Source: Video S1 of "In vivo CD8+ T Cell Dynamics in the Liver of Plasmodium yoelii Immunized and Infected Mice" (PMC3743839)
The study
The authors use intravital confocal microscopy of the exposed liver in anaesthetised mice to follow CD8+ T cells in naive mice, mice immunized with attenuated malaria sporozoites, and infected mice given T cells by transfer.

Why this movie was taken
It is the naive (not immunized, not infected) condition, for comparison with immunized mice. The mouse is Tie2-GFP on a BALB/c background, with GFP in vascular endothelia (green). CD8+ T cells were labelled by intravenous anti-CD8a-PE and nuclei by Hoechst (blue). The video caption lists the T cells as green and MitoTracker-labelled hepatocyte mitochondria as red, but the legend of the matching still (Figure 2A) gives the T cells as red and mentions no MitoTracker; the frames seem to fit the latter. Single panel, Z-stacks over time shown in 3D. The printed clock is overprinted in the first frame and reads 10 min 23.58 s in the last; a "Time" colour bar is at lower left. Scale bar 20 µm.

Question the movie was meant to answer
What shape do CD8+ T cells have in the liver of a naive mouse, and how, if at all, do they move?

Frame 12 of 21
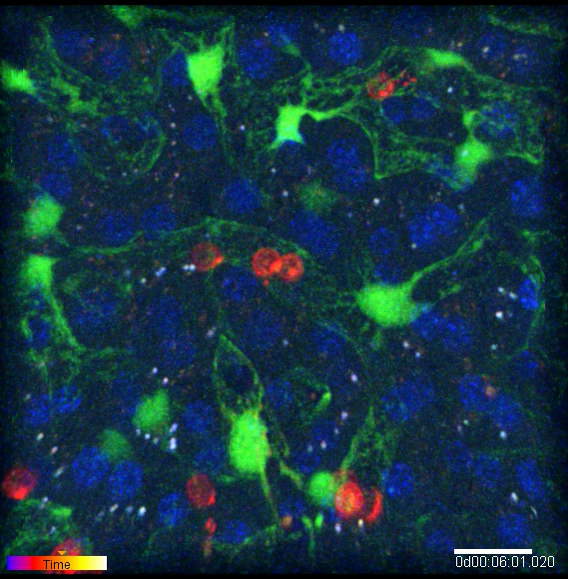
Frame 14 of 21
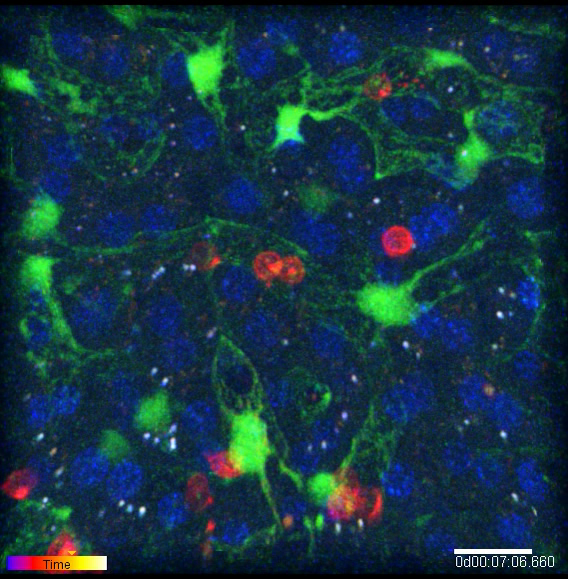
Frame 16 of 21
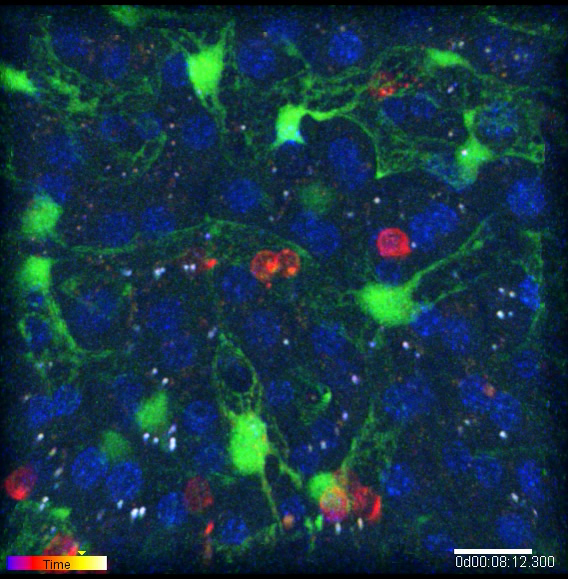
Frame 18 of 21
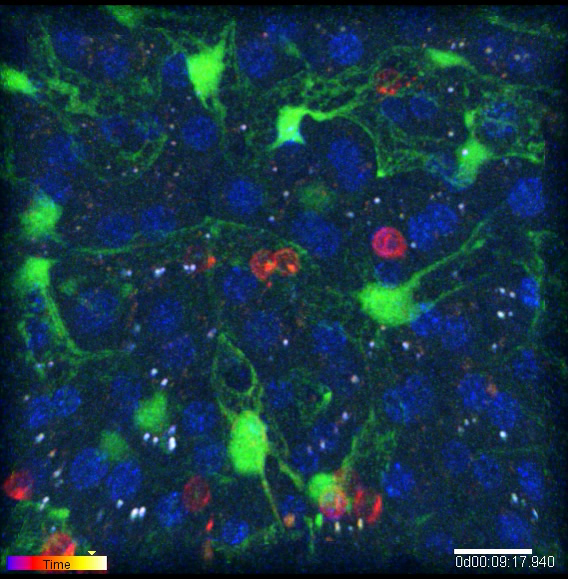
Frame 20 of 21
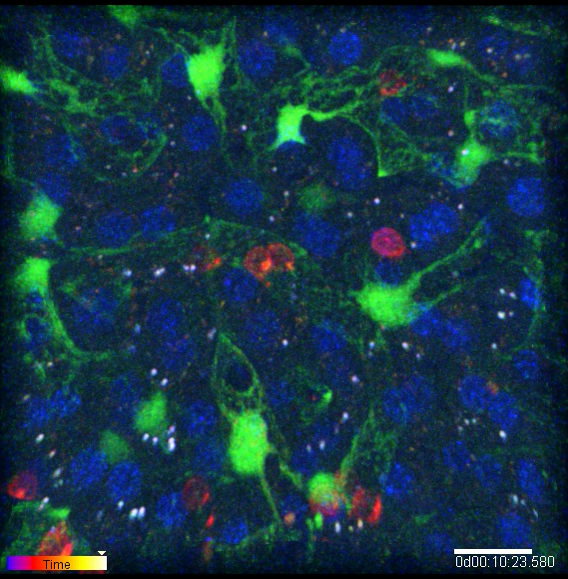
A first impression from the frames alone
The travelling cell moves onto a GFP-rich body and stays overlapping it for minutes. Seen: after rounding up, the cell moves about 6 µm toward the GFP body and increasingly overlaps it in projection. Its signal becomes mixed with GFP, while the resident's crescent barely moves. Inference: it could be adhering to the endothelial nuclear bulge, engaging a GFP-positive cell, passing under the endothelium, or simply lying above or below it. A persistent heading that ends in overlap with a particular cell is more than passive retention would need.

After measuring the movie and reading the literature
T cell drifts across a fixed green body
In one normal mouse liver, one newly arrived T cell creeps about 5–6 µm until it lies over or under a fixed green body, and the apparent mixing of colours is mainly red laid over a green signal that was already there; whether the two cells touch cannot be told.

What cannot be tested comes first: this movie is a projection, with no depth, lumen or Kupffer label. It cannot show whether the T cell touches the green body, on which side of the vessel wall it lies, or what the body is.

What is seen concerns one cell, in one movie, at five distinct time points. A red CD8+ T cell, elongated at frame 10 if the link holds, is round at frame 12 beside a green body about 8.7 µm wide. It then shifts left by 4.7–6.3 µm in 4.4 minutes, about 1.1–1.4 µm/min, while tissue drift stays under 1.5 pixels. Its overlap with the body grows from 0.14 to 0.55.

The colour mixing is mostly display. The green body, a green speck and a blue nucleus stood there before the cell. After registration, green in the footprint rises by 0.4–7.2 levels, against 81–139 for red; frames before the event vary by -8 to +13. A 10% spike-in would lift frame 14 from 2 to 15 levels and frame 20 from 6 to 14. So a large gain of GFP is unlikely but a small one is not excluded. One result goes against this reading: the red and green gains correlate at +0.64 in frame 14 and +0.26 in frame 12, above the null frames, and then turn negative. I cannot explain this fully.

Is the heading special? Random headings give as much overlap in 15% of cases and random positions on green vessel in 19%. Of two trackable arrivals, one ended over a green body; the other also crept left, about 2.7 µm, without nearing one. That weakens attraction as the cause. On the other side, all four steps of the first cell went left, and by a strict mask that undercounts overlap none of six red blobs in frame 8 lay over a green body. The chance figures settle nothing. A dim neighbour shifted left during the arrival, which fits crowding, but its outline was partly covered.

The paper reports slow confined crawling of naive cells, mean 2.69 µm/min, and plots it in Figure 3. This motion is of that class. Figure 2A shows the field before the event, and S1 and S2 show other experiments. Three further movies lack the green label. Reviews and culture work establish T-cell contact with sinusoidal cells. New is only one unreported projected overlap.

I put ordinary slow displacement ending in projected overlap at 75%, specific adhesion at 14%.

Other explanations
1) Specific adhesion to, or engagement of, the GFP-positive cell: 14%. For: 4 of 4 steps leftward and overlap growing to the end; early red-green correlation. Against: 1 event; 1 of 2 tracked arrivals creeps without nearing a GFP body; path passes below the body centre; chance overlap 15–19%.
2) Passage under the endothelium: 4%. For: it would look like this. Against: nothing in the projection shows it, and it is untested; the paper's statement of no extravasation concerns transferred cells, a different condition.
3) Passive push by flow or neighbours, no crawling: inside the best explanation, not separable. For: a dim neighbour shifts left in the arrival interval. Against: the crescent resident stays.
4) Tissue or stage drift: below 2%.
5) GFP uptake or membrane exchange: about 3%. Green does not rise beyond the null spread, but a gain of a few percent of red is not excluded, and the frame 14 correlation of +0.64 is for it.
6) Wrong link between the elongated cell of frame 10 and the round cell of frame 12 (65 s gap): about 15%; it affects the word 'arrival', not frames 12–20. Frames 12–20 linkage rests on shape and small steps.

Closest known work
Nearest: PMC3743839 (source, opened). Same: slow, locally confined naive CD8+ movement in this mouse. Differs: no mention of a cell meeting a GFP body. What is left as new is one unreported projected overlap, not a new behaviour.
PMC7527534 (opened in part): review; sinusoids allow T-cell contact with LSEC, Kupffer cells and hepatocytes, and iNKT cells crawl slowly without direction; differs in cell type and antigen.
PMC4055751 (opened in part): naive CD8 T cells form multifocal synapses with antigen-loaded LSEC; differs in being in vitro with cognate antigen.
PMC5958313 (opened in part): CD8 T cells in Listeria-infected liver; differs in infection and antigen.

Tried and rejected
Large GFP gain: not supported, with a spike-in as positive control; a small gain is not excluded. Drift: rejected. Fading as going deeper: not supported, another arrival fades too. Edge sharpness as a depth cue: uninformative, this body 0.096, most others 0.084–0.115. Several fixed discs for residents in checks were misplaced and are not used. Template tracks of other residents (the pair, -6 px; lower left, -5 px; top, +10 px) are confounded by fading and are not read as motion. The earlier statement that green stayed within 5 levels was for unregistered frames and is replaced by the registered values.

